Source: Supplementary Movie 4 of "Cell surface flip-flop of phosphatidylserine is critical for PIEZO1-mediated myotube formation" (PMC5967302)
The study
The authors use cultured mouse C2C12 myoblasts, human primary myoblasts and mice to study how muscle precursor cells (myoblasts) form multinucleated myotubes. They test proteins that move phospholipids across the plasma membrane, and PIEZO1, a mechanosensitive calcium channel, by removing them and following the cells in differentiation medium.

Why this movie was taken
It is the PIEZO1-deficient member of a set of time-lapse movies; the others show wild-type cells and cells lacking other proteins. The C2C12 cells here carry CRISPR/Cas9 mutations in Piezo1. Single panel, differential interference contrast (DIC) in greyscale, with no fluorescent marker, 20x objective. Cells were in low-serum differentiation medium for 2 days before filming began. One frame every 20 min, 112 frames, played at 5 frames/s. The printed clock is h:min from the start of imaging and runs from 00:00 to 37:00. Scale bar 50 µm.

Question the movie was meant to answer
How do differentiating myoblasts without PIEZO1 behave over time, in their contacts with neighbours and in the shape of the cells they form?

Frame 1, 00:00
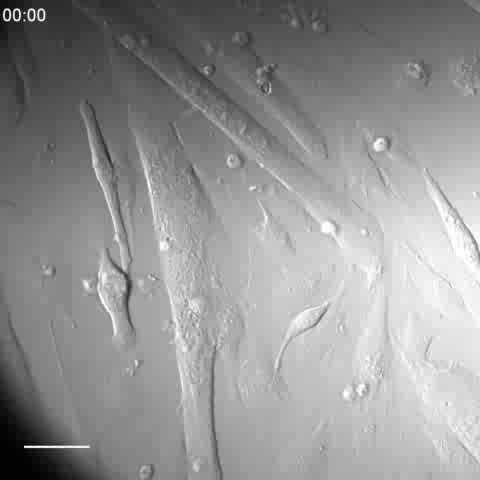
Myoblasts build muscle fibres by leaving the cell cycle, elongating, adhering to one another and merging their membranes, so that many nuclei share one cytoplasm. From other work, fusion needs cadherin-based adhesion, actin-driven protrusions, the fusogens Myomaker and Myomerger, and phosphatidylserine briefly exposed at the cell surface. The young myotube then has to hold a long, narrow form, which depends on cortical actomyosin and attachment to the substrate. PIEZO1 admits calcium when membrane tension rises, so it could link membrane state to actomyosin contraction. Removing it tests whether that signal promotes fusion, restrains it, or shapes the resulting syncytium.

After two days in low serum, these mutant cells have already differentiated well, so PIEZO1 loss has not blocked elongation or, probably, fusion. Two cells stretch roughly 300 µm or more, and the one left of centre broadens to about 40 µm around a granular middle; they are probably myotubes, although DIC does not let me count their nuclei confidently. Smaller, spindle-shaped cells, probably unfused myoblasts, remain between them. On the left, a slender cell's tip touches or overlaps a thicker neighbour, a contact to follow, but a shared cytoplasm cannot be inferred from one frame.

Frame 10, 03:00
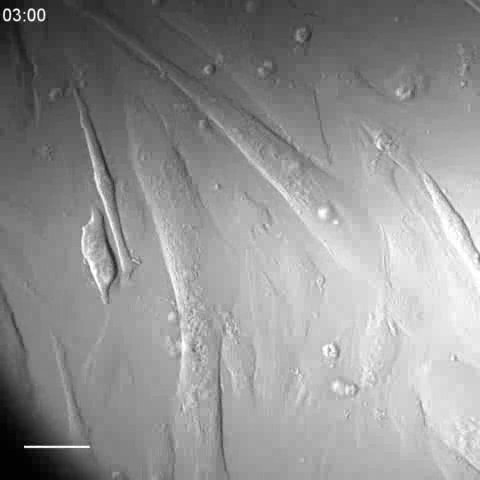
The thicker cell on the left touches its slender neighbour and moves on without fusing, so here contact alone did not commit the pair. They separate by 00:40. The thicker cell stretches to about 110 µm by 01:20, then pulls in its trailing end, shortens to about 70 µm and slides up beside the slender cell, leaving a faint strand that is probably a retraction fibre. Front protrusion followed by rear contraction explains this, so actomyosin in these mutants can still drive migration. One failed contact says little about fusion efficiency.

The long diagonal myotube redistributes its contents: its granular core travels roughly 60 µm toward the lower end, the upper arm narrows and the body widens. Nuclei and organelles are probably being carried along microtubules or pushed by uneven cortical contraction, though movement of the whole cell also contributes. The small spindle cell between the large cells loses its raised outline within an hour. It probably flattened; no membrane merger is visible.

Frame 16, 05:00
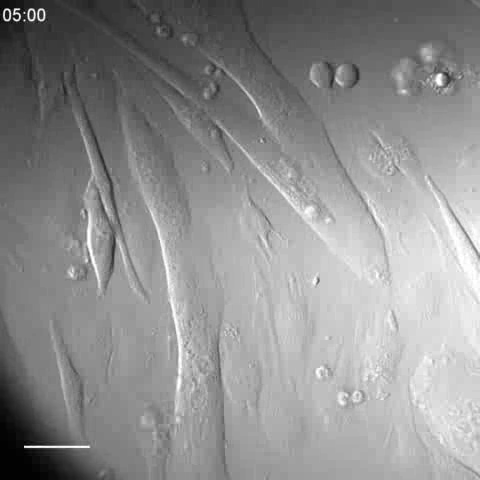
The long diagonal myotube now shares a blunt end with a broad, flat neighbour, making this pair a candidate for fusion. The myotube's right margin was sharp at 03:00. It fades by 04:00, and by 04:20 a new outer edge runs alongside it, widening the combined body from about 35 to 50 µm. Two arms remain distinct above, but I see no clear boundary between them lower down. If they fused, the opened membrane contact would let the cytoplasms merge, and weak cortical tension could let the body spread. The flat cell could instead be sliding underneath or thickening its edge; DIC cannot show that membranes or contents mixed.

On the left, the thicker myoblast re-engages its slender neighbour. It extends a process upward by 03:40 and lengthens from about 75 to 90 µm, while its trailing strand disappears. The pair stays closely apposed, but both outlines persist, so renewed adhesion has not yet visibly led to fusion.

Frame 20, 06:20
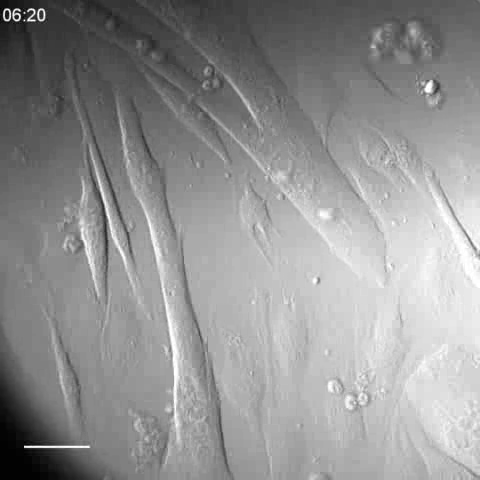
The diagonal pair still behaves as one body. Below the fork no boundary returns, and granular material now lies across the width near the base of both arms, where it was mostly confined to the left side. This strengthens the case for fusion with mixing cytoplasm, though overlap remains possible without a membrane or content marker.

The long cell left of centre draws in its flat right margin, narrowing from about 27-30 to 20-22 µm, while its granular core slides some 40 µm toward the lower end. Cortical actomyosin probably tightens it, so PIEZO1 loss has not abolished contraction.

Two equal round cells near the diagonal body spread into thin spindles within about an hour. They are probably daughters of a recent division, suggesting some myoblasts are still cycling in low serum.

The left pair stays unfused: the thicker myoblast lengthens to about 120 µm and trails a fine process, and a gap separates their lower halves.

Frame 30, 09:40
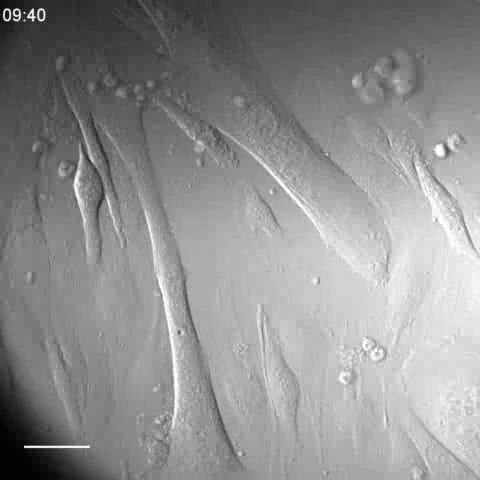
The diagonal pair now looks more like one syncytium. Between 07:20 and 08:40 the left arm disappears as a separate outline and the fork is lost, leaving a broad trunk about 40-45 µm wide, with granules spread across its upper part. Its lower tip, pointed at 07:20, turns blunt and rounded by 08:40. Fused cytoplasm with weak tension along its length could do this, but the arm might simply have flattened or withdrawn.

The long cell left of centre becomes uneven instead: its upper bulge disappears by about 08:00 and that end spreads into a flat fan, while the waist stays near 20 µm and the lower end flares. Tension and adhesion probably differ along its length.

The left pair still does not fuse. The thicker myoblast shortens from about 120 to 90 µm and thickens as it slides up against its slender neighbour, which then retracts its own lower process by more than 60 µm after 08:40. Contraction and detachment therefore remain vigorous without PIEZO1.

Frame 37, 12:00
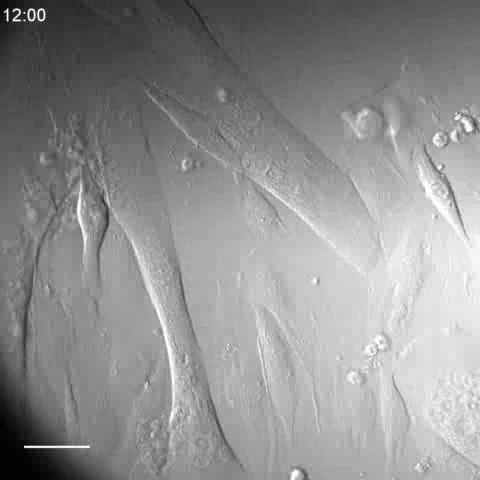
The slender myoblast is probably absorbed by the long cell left of centre. It draws in its lower process by another 60 µm or so between 09:40 and 10:00, lying along the long cell's upper margin, and by 10:20 its whole raised outline is gone. The upper end of the long cell's own margin fades too, leaving smooth, flat cytoplasm beside it. An opened contact would let the slender cell's volume drain into its neighbour, but abrupt flattening or sliding beneath it would look the same. The thicker myoblast stays raised throughout, so hours of contact did not visibly join the original pair.

The long cell's upper trunk then widens from about 15 to 30 µm, to which added volume could contribute, and its margin meets the thicker myoblast by about 11:40; both outlines remain. Its lower waist stays near 20 µm, so spreading is local, probably through uneven cortical tension and adhesion.

The diagonal body gains another fusion candidate. A small granular cell on its flank smooths into a spindle by 10:00, then aligns alongside. By 12:00 their outer edges join, although part of the dividing line persists; this is close adhesion, perhaps early fusion. The trunk broadens to about 50 µm without lengthening, but the cause cannot be assigned to PIEZO1 loss from this movie alone.

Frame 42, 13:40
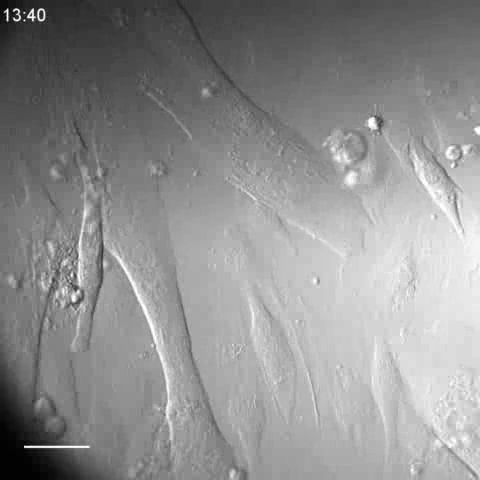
The diagonal body probably absorbs its flank cell while losing a sharply held shape. The dividing line between them, still present at 13:00, is largely gone by 13:20, and granules now spread across the broad trunk. Stretches of the outer margin fade too, so thinning of both cells could also hide a boundary; fusion remains unproven. The lower end pulls back roughly 20 µm, mostly around 12:40-13:00, while the trunk widens to nearly 60 µm. Local detachment combined with uneven cortical tension could produce this shorter, flatter form.

The thicker myoblast tightens its association with the long cell without visibly fusing. It extends its lower process about 50 µm and slims as its bulge evens out. The long cell's upper trunk spreads from about 30 to 45 µm, moving the cleft between them some 30 µm down the myoblast, yet their boundary persists. The refractile, granular cluster that appears beside the myoblast at 13:20 is probably a dying cell or its remains, not a fusion partner.

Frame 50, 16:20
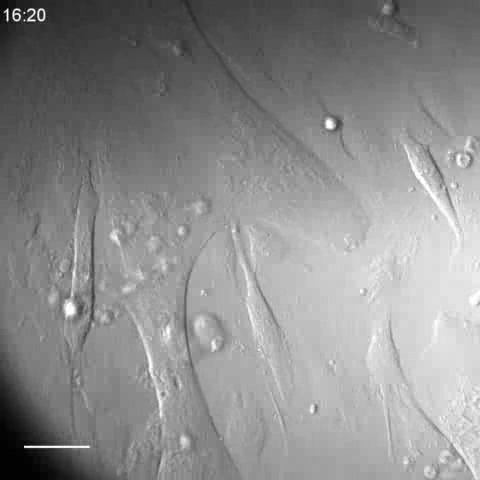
The long cell left of centre now spreads into a sheet, reaching toward the diagonal body. Its upper trunk widens from about 45-50 to 80 µm or more, mainly after 14:40, and even the waist broadens from about 22 to 33 µm. Its right margin becomes a smooth concave arc, as a free edge does when cortical tension pulls it between two adhesions, so the edge still bears tension even as the cell widens. By 16:20 the arc reaches the diagonal body's left flank, whose outline has faded; they may be touching, but fusion is not shown.

The central spindle cell extends an upper process roughly 50 µm by 16:00 and meets the same junction, making it another fusion candidate.

The thicker myoblast keeps both outlines despite many hours beside the long cell. The granular cluster next to it breaks up, leaving one compact refractile body, which supports a dying cell. Out-of-focus spheres first line the myoblast's border, then scatter over the sheet, probably as blebs or debris rather than fusing cells.

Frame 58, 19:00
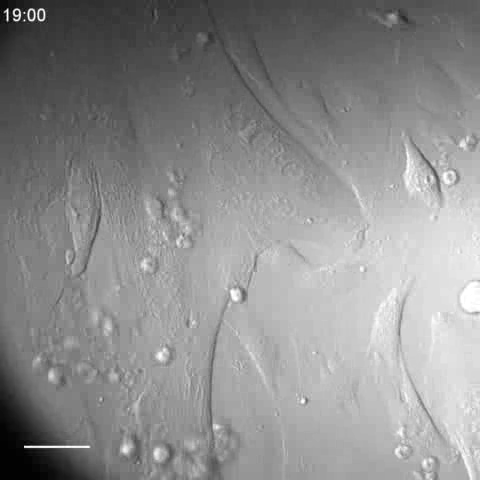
The central spindle cell is now a strong fusion candidate, losing its outline at a contact much as the slender myoblast did. After about two hours at the junction it draws its lower end up some 50 µm toward the contact, then loses its raised outline between 18:00 and 18:40. By 19:00 one nearly continuous margin runs from the long cell's sheet, past the spindle's former place, into the lower edge of the diagonal body. Fusion would let its volume drain into the sheet; abrupt flattening or sliding underneath remains possible, so a single shared syncytium is not proven.

The long cell keeps spreading on its other flank. Its sharp left margin fades from the top downward and the cleft beside the thicker myoblast fills, so the former waist now lies within a sheet probably 80 µm wide. Local adhesion and protrusion outweigh cortical tension here, though the right edge remains a taut arc.

The thicker myoblast retracts its lower end about 60 µm and broadens, still unfused. The refractile sphere settling on the arc drifted in, probably a detached dying cell.

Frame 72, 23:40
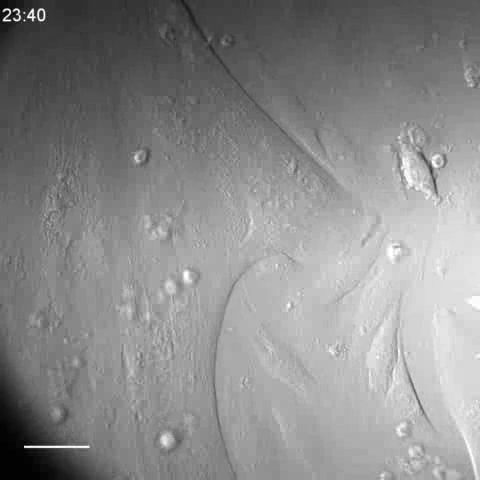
The left side now looks like one very broad, thin sheet, and the thicker myoblast seems to have joined it. After many hours as a separate cell, this myoblast loses its raised outline between 19:00 and 19:40. Only faint edge fragments remain until about 22:00, and by 23:40 lengthwise streaks and a rough granular patch lie around its former place. Fusion would explain this, but abrupt flattening fits too, and the patch could be gathered organelles or the remains of a cell.

The sheet spans over 100 µm with few visible internal boundaries, so spreading and perhaps repeated merging are outpacing any narrowing into a tube. Its free edge still carries tension: the kink at the spindle's former junction smooths into one continuous arc by 20:40 and then barely moves at mid-height, probably because cortical actomyosin balances adhesion at either end.

The diagonal body keeps a rounded lower end until about 22:00. A slender process then appears beside it by 23:00 and the rounded margin fades, suggesting a new contact, while the body's upper right edge pulls straight. The small granular cell near its right flank alternates between a smooth and a rough outline but stays raised and attached, so surface blebbing from cortical contraction is as likely as damage.

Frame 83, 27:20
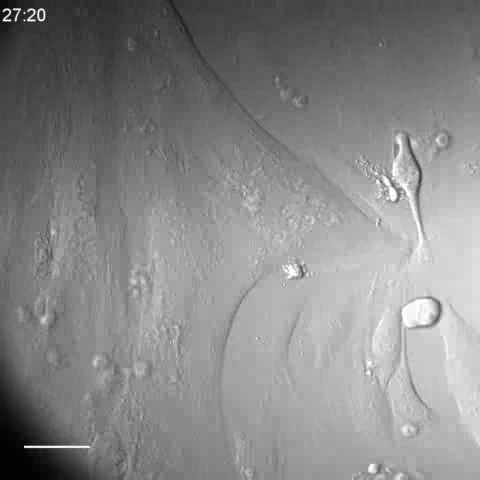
The small granular cell beside the diagonal body becomes the next fusion candidate. It sheds its rough outline by 25:00, becomes a smooth spindle and sends a process toward the sheet, lengthening from roughly 60 to 100 µm. By 26:40 its flared foot reaches the sheet's pointed corner. This is probably adhesion-guided protrusion, and its raised outline remains intact.

The sheet still does not narrow into a tube. Its upper right edge bends into a shallow concave arc and its corner reaches some 40-50 µm farther, as if cortical tension pulls the free edges between anchored points. Rounded granular bodies gather behind this corner; nuclei or vacuoles are both possible.

A second raised cell migrates in after 25:20, stretches into a spindle by 26:40, then rounds to about 28 µm by 27:20 above the slender cells. Rapid detachment and contraction, or mitotic rounding, could explain this; no division or merger is visible.

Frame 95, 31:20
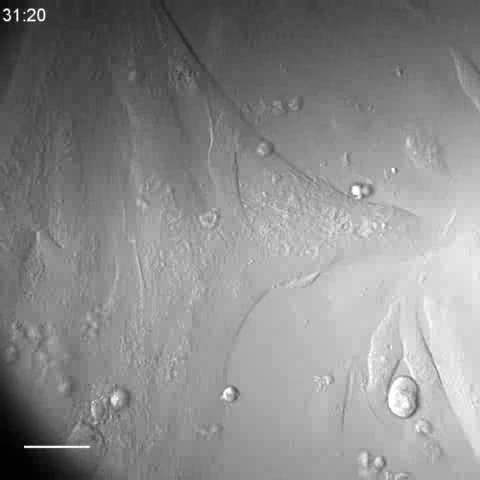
The small spindle cell probably fuses with the sheet, and it is the clearest candidate so far because a nucleus-like body appears to enter with it. After more than two and a half hours of contact it draws in around its foot, and by 29:20 its margin curves into the sheet's edge. Its raised outline collapses between 29:20 and 30:00, leaving a flat patch around one rounded body some 10-15 µm across with a central dot. By 31:00 that body lies in line with the sheet's own rounded bodies and no border separates them, which favours nuclei over vacuoles. An opening membrane contact would let volume and nucleus pass into the sheet, but sudden flattening onto or under the edge remains possible.

The sheet's granular bodies advance some 40 µm toward this corner, while its upper edge becomes more concave and the arm behind it tapers. Cortical tension now shapes this arm, yet the main sheet stays broad. New lengthwise ridges within it could be tension folds or persistent cell borders, so a single syncytium is uncertain.

The raised round cell travels about 65 µm, repeatedly elongating and rounding without dividing. This favours contraction-driven migration over mitotic rounding.

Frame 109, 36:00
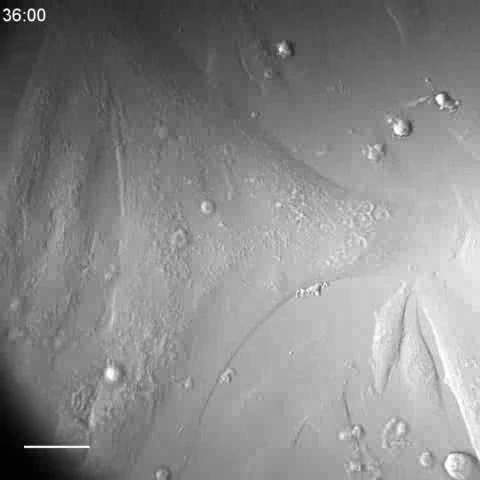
The sheet keeps its broad form as its free edges relax and spread. Its lower margin fills part of the notch and becomes a longer, shallower arc, while the arm by the corner widens from about 55 to nearly 70 µm. The upper edge wrinkles around 33:40-34:20, then loses its sharp outline by 35:20, probably as local tension falls and protrusion flattens the margin. This reverses the tapering I saw at 31:20. Two short internal borders behind the arm fade, compatible with further merging or with relaxed folds, yet long ridges persist on the left. Rounded bodies roughly 10-12 µm across crowd near the corner; that size favours clustered nuclei, though vacuoles remain possible.

The round cell wedges between the two slender cells and extends a process upward by 33:40, then reverses polarity by 34:20 and moves about 80 µm away by 36:00. It does not fuse, and the slender pair stays separate, so these mutants still do not fuse at every contact.

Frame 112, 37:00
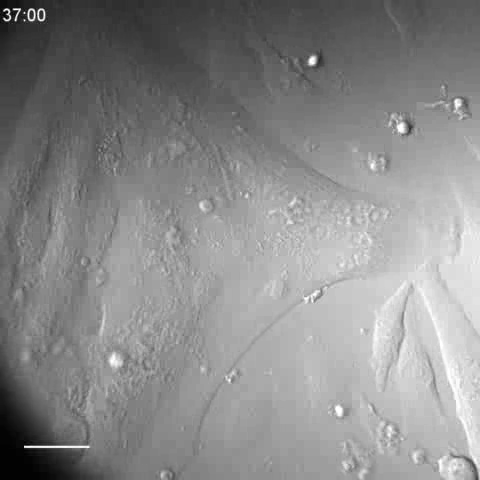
The sheet reorganises internally but still does not become a tube. Its most prominent long ridge persists at 36:20, fades by 36:40 and is gone from that place by 37:00, while another crease lengthens nearer the upper edge. Since such lines come and go within an hour, some are probably tension folds, so the loss of a line is only weak evidence of fusion. The lower arc barely moves and probably stays under balanced tension. Beyond the corner, a thin rounded margin becomes clear by 36:40 and runs down to the slender cells' tips. This is probably a lamella making contact; the slender pair keeps its outlines.

Over 37 h, these PIEZO1-deficient cells adhere, contract, migrate and probably fuse, yet build a sheet well over 100 µm wide. Wild-type cells filmed the same way keep parallel tubes about 20-40 µm wide at 23:20, in a more crowded field, so holding a narrow form is where the mutant differs most. A likely explanation is merging without enough organised cortical tension, perhaps because calcium entry through PIEZO1 normally supports actomyosin. Testing that requires membrane, nuclear and myosin markers, equal cell density and PIEZO1 rescue.

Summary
Myoblasts build a muscle fibre by adhering, opening their membranes to one another and holding the shared cell in a narrow form with cortical actomyosin. At 00:00 these PIEZO1-deficient cells are already elongated, some probably myotubes. They migrate and contract actively. A diagonal myotube and its flat neighbour probably merge between 04:00 and 08:40. A slender myoblast stays beside a thicker one for hours without joining it, then loses its outline against the long cell left of centre at 10:00-10:20, probably by fusing with that cell. Shape control then weakens. The long cell, a narrow column at 06:20, spreads to 80 µm or more by 16:20. A spindle cell at 18:00-18:40, the thicker myoblast at 19:00-19:40 and a small spindle at 29:20-30:00 each lose their raised outlines where they meet the spreading cells, probably by fusion; the last leaves a nucleus-like body among those of the sheet. By 23:40 a thin sheet over 100 µm wide occupies the left side. It reshapes its edges and gathers rounded bodies, but remains a sheet at 37:00.

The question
The movie answers this partly. PIEZO1-deficient myoblasts make, keep and break contacts, and several probably fuse, so PIEZO1 loss does not visibly stop merging. Their clearest behaviour is the change of form: narrow cells at 00:00 and 06:20, spreading at 16:20, and a broad sheet at 27:20 and 37:00. In the companion wild-type movie, myotubes stay parallel and about 20-40 µm wide at 23:20. That fits PIEZO1 helping to keep myotubes slender, probably through calcium-dependent actomyosin, which nothing here reports. DIC shows neither membrane opening nor content mixing, and one spindle cell lost its outline at 00:00-00:40 with no visible merger, so flattening or overlap could mimic fusion. One field per genotype, with the wild-type cells more crowded, cannot establish a cause or a fusion rate. In primary mouse myoblasts, Piezo1 knockdown instead reduced fusion (PMC8834081), so its effect on fusion itself is unsettled.

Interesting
1. The long cell begins to widen just after the slender myoblast disappears against it at 10:20, from about 15 to 30 µm by 12:00, and keeps spreading until 16:20. Fusion may feed spreading first, and spreading then bring more neighbours into contact. Low to moderate confidence; tracking membrane, volume and phosphorylated myosin, with fusion blocked by Myomaker loss, would test the order.

2. Free edges form smooth concave arcs from 16:20 to 37:00, so tension survives along edges while the cell body stays wide. The companion movie of cells lacking the phospholipid flippase ATP11A shows similar broad sheets with concave edges from 13:00, which suggests, without proving, that both losses disturb where tension acts. High confidence in the arcs, low in the cause; laser cutting of edge and interior cortex, with myosin imaging and PIEZO1 rescue, would test it.

3. Rounded bodies about 10-12 µm across crowd near the sheet's corner from 27:20 to 37:00, and one apparently comes from the small spindle at 30:00-31:20. They could be nuclei clustering because a sheet lacks the long axis that normally spaces them. Moderate confidence that they are nuclei, low in the reason; nuclear and microtubule labels, with cells confined to narrow adhesive lines, would test it.

